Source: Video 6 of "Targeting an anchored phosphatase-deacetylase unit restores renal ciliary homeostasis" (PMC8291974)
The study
The authors use mouse inner medullary collecting duct (mIMCD3) cells, gene-edited to remove AKAP220 or to change its main protein phosphatase 1 (PP1) binding motif, and test what AKAP220 and its partners do in primary cilia and the cytoskeleton.

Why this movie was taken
It belongs to a photobleaching (FRAP) set comparing wild-type, AKAP220 knockout and AKAP220-ΔPP1 cells; this one is AKAP220-ΔPP1, in which the KVQF motif of AKAP220 is replaced by TATA. Live cells stably express the ciliary marker Arl13b-GFP (shown in grey) from a lentivirus and were kept in 0.1% serum for 24 h. Imaging was on an OMX SR super-resolution microscope with a 60x oil objective at 37°C. Five images were planned before a 488 nm laser pulse (0.1 s, 30% transmission) on a spot at the cilium tip; the methods give 350 time points at 10 ms intervals. Single panel, no printed clock or scale bar.

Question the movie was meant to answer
How does Arl13b-GFP signal in the cilium behave over time after the tip is bleached in AKAP220-ΔPP1 cells?

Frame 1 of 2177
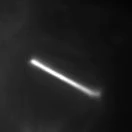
The primary cilium of a kidney collecting-duct cell is a single antenna: a microtubule axoneme growing from a basal body, sheathed in membrane continuous with the cell surface but kept distinct by the transition zone at its base. Arl13b is a small GTPase held on the inner face of that membrane by palmitoylation, so Arl13b-GFP outlines the ciliary membrane. In other work, such membrane proteins spread along the cilium mainly by lateral diffusion, while exchange with the cell body is slower. AKAP220 normally anchors PP1 near its targets; here that binding motif is mutated, and low serum has favoured ciliation.

Bleaching the tip will ask whether unbleached Arl13b can move in. Refilling as the shaft dims would indicate sharing of one ciliary pool; refilling with no lasting loss from the shaft would suggest supply from the cell.

For now the cilium looks intact, with no sharply bleached gap. Arl13b is strongly concentrated along a straight shaft above faint surrounding haze, probably cell-body or out-of-focus signal. One end is dimmer, blurred and slightly bent, perhaps because it leaves the focal plane or carries less Arl13b. This frame alone does not establish which end is the tip.

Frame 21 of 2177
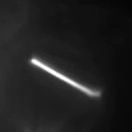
The ciliary pool of Arl13b stays at steady state over this interval: the shaft keeps its length and its brightness profile, the dim bent end is no darker, and neither end shows a bleached gap. Individual Arl13b molecules are probably still diffusing along the membrane, but uniform labelling hides that traffic until bleaching marks part of the pool. The stable signal therefore does not tell us whether the protein is mobile or fixed, or whether losing PP1 anchoring matters.

The laser pulse has probably not yet fired. The movie has about six frames for each planned time point, so if images were simply repeated, this stretch covers only three or four of the five pre-bleach images, likely a few tens of milliseconds. It gives the baseline for judging later loss and refilling. The persistent dimness of the bent end is thus more likely a feature of focus or Arl13b distribution than of bleaching.

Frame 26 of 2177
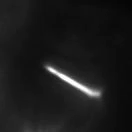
The laser pulse has destroyed GFP fluorescence at the straight, formerly bright end of the cilium, identifying that end as the probable tip and the dim, bent end as the probable base. About the outer fifth of the visible length drops out abruptly, while the remaining shaft keeps its line and the bend stays in place. This fits bleaching rather than retraction: axoneme and membrane presumably still extend through the dark segment, with Arl13b still there but its GFP dark. The pulse also reaches beyond the cilium: the haze around the tip loses about a third of its signal while haze far from it does not, so out-of-focus Arl13b-GFP in the cell body was probably bleached too.

The new edge is graded, with a faint end and a slightly narrower, weaker stretch before full shaft brightness. That could be the beam's soft margin, Arl13b diffusing across the boundary during the 0.1 s pulse, or an image caught partway through it. No clear refilling follows yet, so mobility remains untested.

The shaft and bent end also brighten, the base by about 35%. Bleaching cannot add fluorescence, and protein import is unlikely this quickly, so a focus change or altered image scaling is likelier.

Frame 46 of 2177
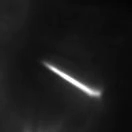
Unbleached Arl13b-GFP is probably starting to diffuse along the ciliary membrane into the bleached tip, and the shaft just behind the edge loses signal as the dark side gains it. The abrupt, blunt edge becomes a long, fading taper that pivots about a nearly fixed point: on the shaft side the signal drops by roughly a fifth near the boundary, while beyond it the faint part rises and creeps outward. Smoothing across a boundary is what lateral diffusion predicts, because bright and dark molecules wander both ways. The axoneme is unlikely to grow measurably this fast, and growth would not drain the shaft behind the edge.

The narrow stretch farther back evens out almost at once, so Arl13b may have been briefly depleted there, although an image captured partway through the pulse could look similar. The outer shaft tilts slightly, so passive sway or a focus change may add a little to the change.

The tip remains almost empty of signal. The nearby shaft is the likely source, although its near-saturated display hides losses farther back. Supply from the cell body and any effect of losing PP1 anchoring remain untested.

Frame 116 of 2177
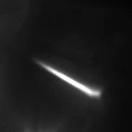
Unbleached Arl13b-GFP keeps spreading into the bleached tip, and the nearby shaft still appears to be paying for it. The faint leading end reaches steadily farther outward and the signal in the middle of the dark segment about doubles, while the brightest part of the outer shaft draws back slightly toward the base. The taper therefore lengthens at both ends, as expected when bright and dark molecules mix across a boundary by lateral diffusion in the ciliary membrane. Axoneme growth would not thin out the signal behind the advancing end.

This continues the exchange seen at frame 46 and strengthens the case for sharing within one ciliary pool. A little more sway of the shaft means a focus change may contribute to the dimming. The bent base stays steady, so no net exchange with the cell body is evident, although balanced traffic would be invisible.

If images were simply repeated, only about a tenth of a second has passed. The tip is still far from refilled, and without the wild-type comparison any effect of losing PP1 anchoring remains unknown.

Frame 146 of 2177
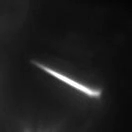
Arl13b-GFP probably keeps diffusing into the bleached tip, but the clearest event now is mechanical: the cilium swings slightly as a nearly straight rod, pivoting about its bent base. The faint outer end first creeps outward while the shaft holds its line. The whole outer shaft then tilts late in the interval, and the bright region shifts outward with it. Primary cilia of this kind lack the machinery for active beating, so thermal bending, fluid motion or movement of the base in the cell cortex is a likely cause.

That swing complicates the FRAP reading. Tilting into the focal plane could lengthen and sharpen the visible shaft without any Arl13b arriving. Because the bright edge no longer draws back, the loss I inferred from the outer shaft at frame 116 is less secure and may have been partly focus.

The long taper persists, so bright and dark Arl13b remain incompletely mixed. The base shows no net change, which leaves supply from the cell body unresolved.

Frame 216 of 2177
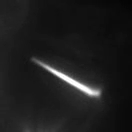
Arl13b-GFP is evening out within the cilium: the outermost segment brightens into a more definite, blunt end, while the saturated part of the outer shaft draws back toward the base, mostly late in the interval. The visible cilium keeps nearly the same length, so the signal is filling in behind a stationary end. That end is probably the closed membrane tip, where diffusing Arl13b can only accumulate or wander back.

The cilium also pivots a little further about its bent base, still as a nearly straight rod, consistent with a stiff axoneme. Tilt could alter focus, but simple movement into focus would not readily brighten the far end while dimming the adjacent shaft. The renewed trade-off partly restores the sharing inferred at frame 116, although a tilt that affects the two regions differently remains possible.

The tip is still much dimmer than the shaft. The base shows no clear change, so supply from the cell body remains unresolved.

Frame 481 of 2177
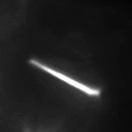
Arl13b-GFP continues to refill the bleached tip, now more gradually. The outermost segment brightens into a clearer, rounded end, and the contrast between tip and shaft shrinks. Because the visible length hardly changes, this still looks like filling of existing membrane by lateral diffusion rather than axoneme growth. Slowing is expected as the gradient between bright and dark molecules flattens, though frame spacing makes a rate hard to judge.

The bright shaft no longer draws back and now reaches slightly farther outward, so the trade-off I stressed at frame 216 has not continued. Mixing in a shared pool could still produce this once the tip is partly filled, because saturation hides modest shaft losses.

The cilium also tilts back a little about its base, and its tip briefly blurs before sharpening, indicating movement through focus. The bent base ends brighter too. Import from the cell body is possible, but focus is an equally good explanation. Recovery remains incomplete.

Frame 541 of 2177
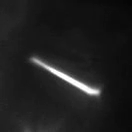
The bleached tip still gains Arl13b-GFP, modestly, while the cilium makes another small swing about its bent base. The outermost segment ends about a tenth brighter than at frame 481, whereas the outer part of the bright shaft changes little or slips slightly. The result is a longer outer segment of nearly even, intermediate brightness, as expected when diffusing Arl13b meets the closed end of the membrane and accumulates there.

The shaft stays nearly straight as it tilts back the other way, reversing the previous movement, as expected of a stiff axoneme pushed passively by thermal or fluid motion. The tip does not become sharper as it brightens, so better focus alone does not readily explain the gain, though the tilt could account for the slight retreat of the brightest part of the shaft.

The base looks nearly unchanged, giving no sign of fresh supply from the cell body.

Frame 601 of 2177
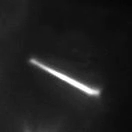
The bleached tip shows no clear net recovery here; instead the cilium wobbles again about its bent base, and the tip moves through focus. The outermost segment blurs and broadens midway, then sharpens as the shaft swings back late on toward its angle at frame 481. The bright part of the shaft reaches outward and then withdraws over the same period. A reversal like that suits passive motion of a stiff axoneme better than Arl13b flowing into the tip and back out.

With the outer segment now nearly even, the gradient that drives net diffusion is weaker, so a slower gain is expected even if Arl13b is fully mobile. The interval is also short, about a tenth of a second if images were simply repeated.

The bent base ends slightly dimmer while the shaft keeps its width. Focus or gradual bleaching by the imaging light could explain this, and the base again gives no sign of net supply from the cell body. The tip remains dimmer than the shaft, so mixing is still incomplete.

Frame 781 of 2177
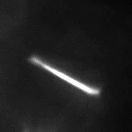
Arl13b-GFP recovery at the bleached tip is levelling off, while the cilium keeps wobbling about its bent base. The extreme end gains roughly another tenth, but the stretch just behind it slips slightly, so the outer segment as a whole hardly changes. The shaft dips one way early, returns, then ends tilted slightly the other way, staying nearly straight throughout. Late in the interval the tip starts to broaden and blur after being sharp, so it has probably moved out of focus or swung during the exposure.

A plateau below the starting level does not by itself mean the remaining Arl13b is immobile, because the closed ciliary pool now contains dark molecules and imaging light may offset small gains. The pace is also informative. A ciliary receptor in other work diffuses at about 0.25 square micrometres per second (PMC3736543), so refilling about a micrometre of closed-ended membrane should take seconds. Here most of the rise fits within about one second if images were simply repeated at 10 ms. Either Arl13b, held by lipid rather than by transmembrane helices, moves faster, or images were spaced more widely. The base looks slightly dimmer, giving no sign of net import.

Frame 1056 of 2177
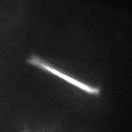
The bleached tip has probably drifted out of the focal plane, so Arl13b-GFP recovery there can't be judged over this interval. The tip is fairly sharp early on, then broadens into a dim, diffuse patch that persists to the end, only slightly tighter last. Meanwhile the shaft stays sharp and pivots slightly about its bent base. A stiff axoneme tilting in depth would do this, because the free end moves farthest. Such lasting blur makes drift out of focus likelier than the swing during exposure I offered at frame 781. Membrane swelling at the tip is possible but less likely, as the patch has no distinct rim or bulb.

The saturated shaft becomes slimmer and the base about a tenth dimmer. Gradual bleaching by the imaging light would fit this, perhaps with Arl13b sharing toward the tip, although focus could contribute. The surrounding haze does not fade in step: its brightest patches dim slightly while the area beside the bleached tip holds or rises a little, as if out-of-focus cell-body signal were evening out after the pulse. Fresh supply from the cell body, if any, is not outpacing the loss in the cilium. A dim tip here is therefore not evidence of immobile Arl13b.

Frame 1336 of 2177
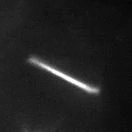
The tip of the cilium swings back into focus, showing that Arl13b-GFP now grades smoothly from the shaft into the bleached region. The tip stays broad and diffuse at first, then tightens fairly abruptly midway, softens a little and ends narrower, while the shaft tilts only slightly about its bent base. This reversal supports the focal drift proposed at frame 1056 and makes membrane swelling less likely.

The outer segment ends brighter and more continuous with the shaft, without the earlier step. Lateral mixing of bright and dark Arl13b should produce such a gradient, but refocusing alone also raises brightness, so the gain can't all be counted as recovery. The tip remains the dimmer end.

The saturated core slims further and retreats slightly from the bend. Bleaching by the imaging light, sharing toward the tip or focus could each contribute; the base gives no sign of net import. Whether lost PP1 anchoring alters this exchange can't be judged without the wild-type comparison.

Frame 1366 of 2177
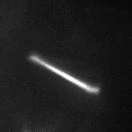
The cilium swings a little about its bent base, and Arl13b-GFP recovery makes no clear progress. The swing comes in small steps from midway through the interval, and the shaft ends at its new angle. The shaft stays straight while the short basal segment barely turns, so the bend becomes slightly more pronounced. That puts most of the flexing near the base and suits a stiff axoneme pushed passively by thermal or fluid motion, though movement of the base in the cell cortex may add to it; in other work, actomyosin-driven motion of the basal body contributes to such fluctuations (PMC7105448).

The smooth gradient from shaft to tip persists, with the tip still the dimmer end. The tip looks somewhat brighter as it narrows, which better focus would explain. The outer limit of the saturated core fluctuates as the cilium moves, so its small retreat by the end isn't good evidence of Arl13b redistribution. The interval spans only about five images. At the pace of the early refilling, a molecule would wander less than a tenth of the cilium's length in that time, so little visible change is expected within an already smooth gradient even if Arl13b is fully mobile.

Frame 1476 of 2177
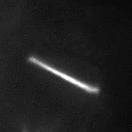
The cilium keeps wobbling passively about its bent base, with no clear net change in Arl13b-GFP recovery. The shaft tilts gradually, swings back almost completely, then tilts again to end slightly beyond its first excursion, staying nearly straight throughout. Because the basal segment barely moves, the bend becomes slightly shallower, opposite to the change at frame 1366. Such small, irregular reversals suit thermal or fluid forces on a stiff axoneme held by a flexible base, rather than active beating.

The saturated core reaches farthest toward the tip during the first tilt, then withdraws, so its outer limit tracks position or focus more than Arl13b supply. The tip ends a little narrower and better defined but still dimmer than the shaft. If images were simply repeated, under 0.2 s passed; mobile Arl13b could mix over a few tenths of a micrometre, easily hidden within an already smooth gradient. The base gives no sign of net import.

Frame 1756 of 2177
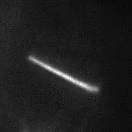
The ciliary pool of Arl13b-GFP is fading along the whole cilium, and the shaft loses somewhat more than the tip. The saturated core narrows progressively and ends broken and no longer uniformly saturated, so the step down to the tip is smaller. The shaft loses at least 15%, more than the display shows because it began near saturation, while the tip loses about a tenth. Repeated imaging has probably bleached GFP along the whole cilium. Uniform bleaching should dim the tip in proportion, so its smaller loss fits continued arrival of bright Arl13b from the shaft by lateral diffusion. The tip also sharpens early and stays narrow, however, so better focus could be masking its own losses.

With less saturation, shaft loss is easier to see here than in earlier frames. The fine graininess of the shaft at the end appears suddenly and is more likely noise than Arl13b clustering.

The cilium shifts slightly as a nearly straight rod, without a large swing. The base dims by about a tenth, so any supply from the cell body fails to offset the loss. Any effect of losing PP1 anchoring still needs the wild-type comparison.

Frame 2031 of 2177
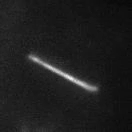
The Arl13b-GFP pool keeps flattening along the ciliary membrane as the shaft loses signal while the formerly bleached tip roughly holds its own. The saturated core shrinks to a short stretch in the basal half of the shaft. The outer segment ends nearly continuous with its neighbour, with only a slightly dimmer, softer extreme end. Imaging light probably bleaches GFP throughout, and the brightest patches of surrounding haze fade slightly too, though the dimmer haze does not. Lateral diffusion of bright Arl13b from the shaft could offset that loss at the tip, although the shifting focus leaves this uncertain.

The cilium also tilts slowly one way about its bent base, then swings back more quickly to just past its starting angle, again as a passive, stiff rod. The shaft fades through both phases, so tilt alone is unlikely to explain it. Grain along the shaft changes from moment to moment, supporting noise over Arl13b clusters.

The base dims along with the shaft, so net import from the cell body still isn't evident.

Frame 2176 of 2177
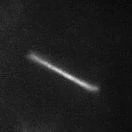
The cilium's free end probably tilts out of the focal plane as the movie closes, so its late dimming is not good evidence that Arl13b-GFP recovery has reversed. The tip stays narrow and well defined at first, then broadens and fades late in the interval, while the mid-shaft remains sharp and the bent base barely moves. A stiff axoneme pivoting at its base would do this, as in the blur around frame 1056. Imaging light may add a little bleaching, but that would not widen the tip.

The movie therefore ends with a smooth gradient in place of the original dark gap. Lateral diffusion of Arl13b along the ciliary membrane remains the best explanation for this partial recovery, so at least some of the pool is mobile in AKAP220-ΔPP1 cells. The base never clearly gains lasting signal, leaving import from the cell unresolved. With focus drift and general fading, one cilium can't give a reliable mobile fraction or show what losing PP1 anchoring changes.

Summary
Arl13b-GFP, lipid-anchored in the ciliary membrane of this collecting-duct cell, probably redistributed by lateral diffusion after bleaching created a pool of dark molecules at the tip. Times below assume about 6.2 movie frames per 10 ms image and leave out any unrecorded pulse time. The cilium was bright along most of its shaft before the pulse (frames 1–21). By frame 26 (about 0.04 s) the outer fifth had gone dark, and haze around the tip had dimmed too. By frame 46 the shaft behind the edge was losing signal as the dark side gained it. By frame 216 (0.35 s) the taper reached the original tip, and by frames 601–781 (1.0–1.3 s) recovery levelled off. This fits refilling of existing membrane rather than axoneme growth. The shaft then faded gradually from about frame 1056 (1.7 s) to the end (3.5 s), probably from imaging light, which narrowed the tip–shaft difference. The cilium wobbled passively as a stiff rod. The base gave no lasting gain that would show supply from the cell.

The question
Partly answered. In this AKAP220-ΔPP1 cilium, Arl13b-GFP vanished from the tip (frame 26), returned as a spreading taper (frames 46–116), then filled a definite end (frames 216–601). About half of the eventual rise in the outer segment had come by frame 216, roughly 0.3 s after the pulse, and the plateau was at most about two-thirds of the displayed starting level. A simple diffusion model reproduces the early refilling. If images were 10 ms apart and the cilium 3–6 µm long, which is assumed because there is no scale bar, Arl13b would diffuse at about 0.5–2 µm² per second, faster than the 0.25 reported for the ciliary receptor SSTR3 (PMC3736543). Wider image spacing would lower that. At least some Arl13b is therefore mobile, and the nearby shaft is the likely source. Recovery stayed incomplete, but saturation, focus drift (frames 781–1336 and the end) and late fading prevent a reliable mobile fraction. The companion wild-type and knockout movies also show refilling from the shaft side and later fading. One cilium of each, differing in length and brightness, can't show what losing PP1 anchoring does.

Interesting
1. The base brightens by about 35% at the pulse, climbs further until about frame 437, and then falls below its starting level by the end. The basal end of the knockout cilium also brightens at its pulse, by less, so altered image scaling may contribute. A focus change could add to it, and rapid Arl13b entry is unlikely. Confidence is low to moderate. Fast z-stacks, or a second, unbleached ciliary label, would test it.

2. Between frames 1 and 2176 the base and tip shift sideways by similar amounts, about 5–7% of the cilium's visible length, so the net movement is partly translation, not only the pivoting I stressed. The haze does not clearly follow, which hints that the cell cortex or basal body moved rather than the stage; actomyosin-driven basal body motion is known from other work (PMC7105448). Confidence is low. A basal-body marker plus fixed beads, with and without actin inhibitors, would test this.

3. The pulse also removed about a third of the out-of-focus signal near the tip, and that haze regained part of it over the movie. This could be cell-body Arl13b-GFP spreading back, although changing noise and processing might mimic it. Confidence is low. Bleaching the cell body alone, away from the cilium, would test whether that pool is mobile.

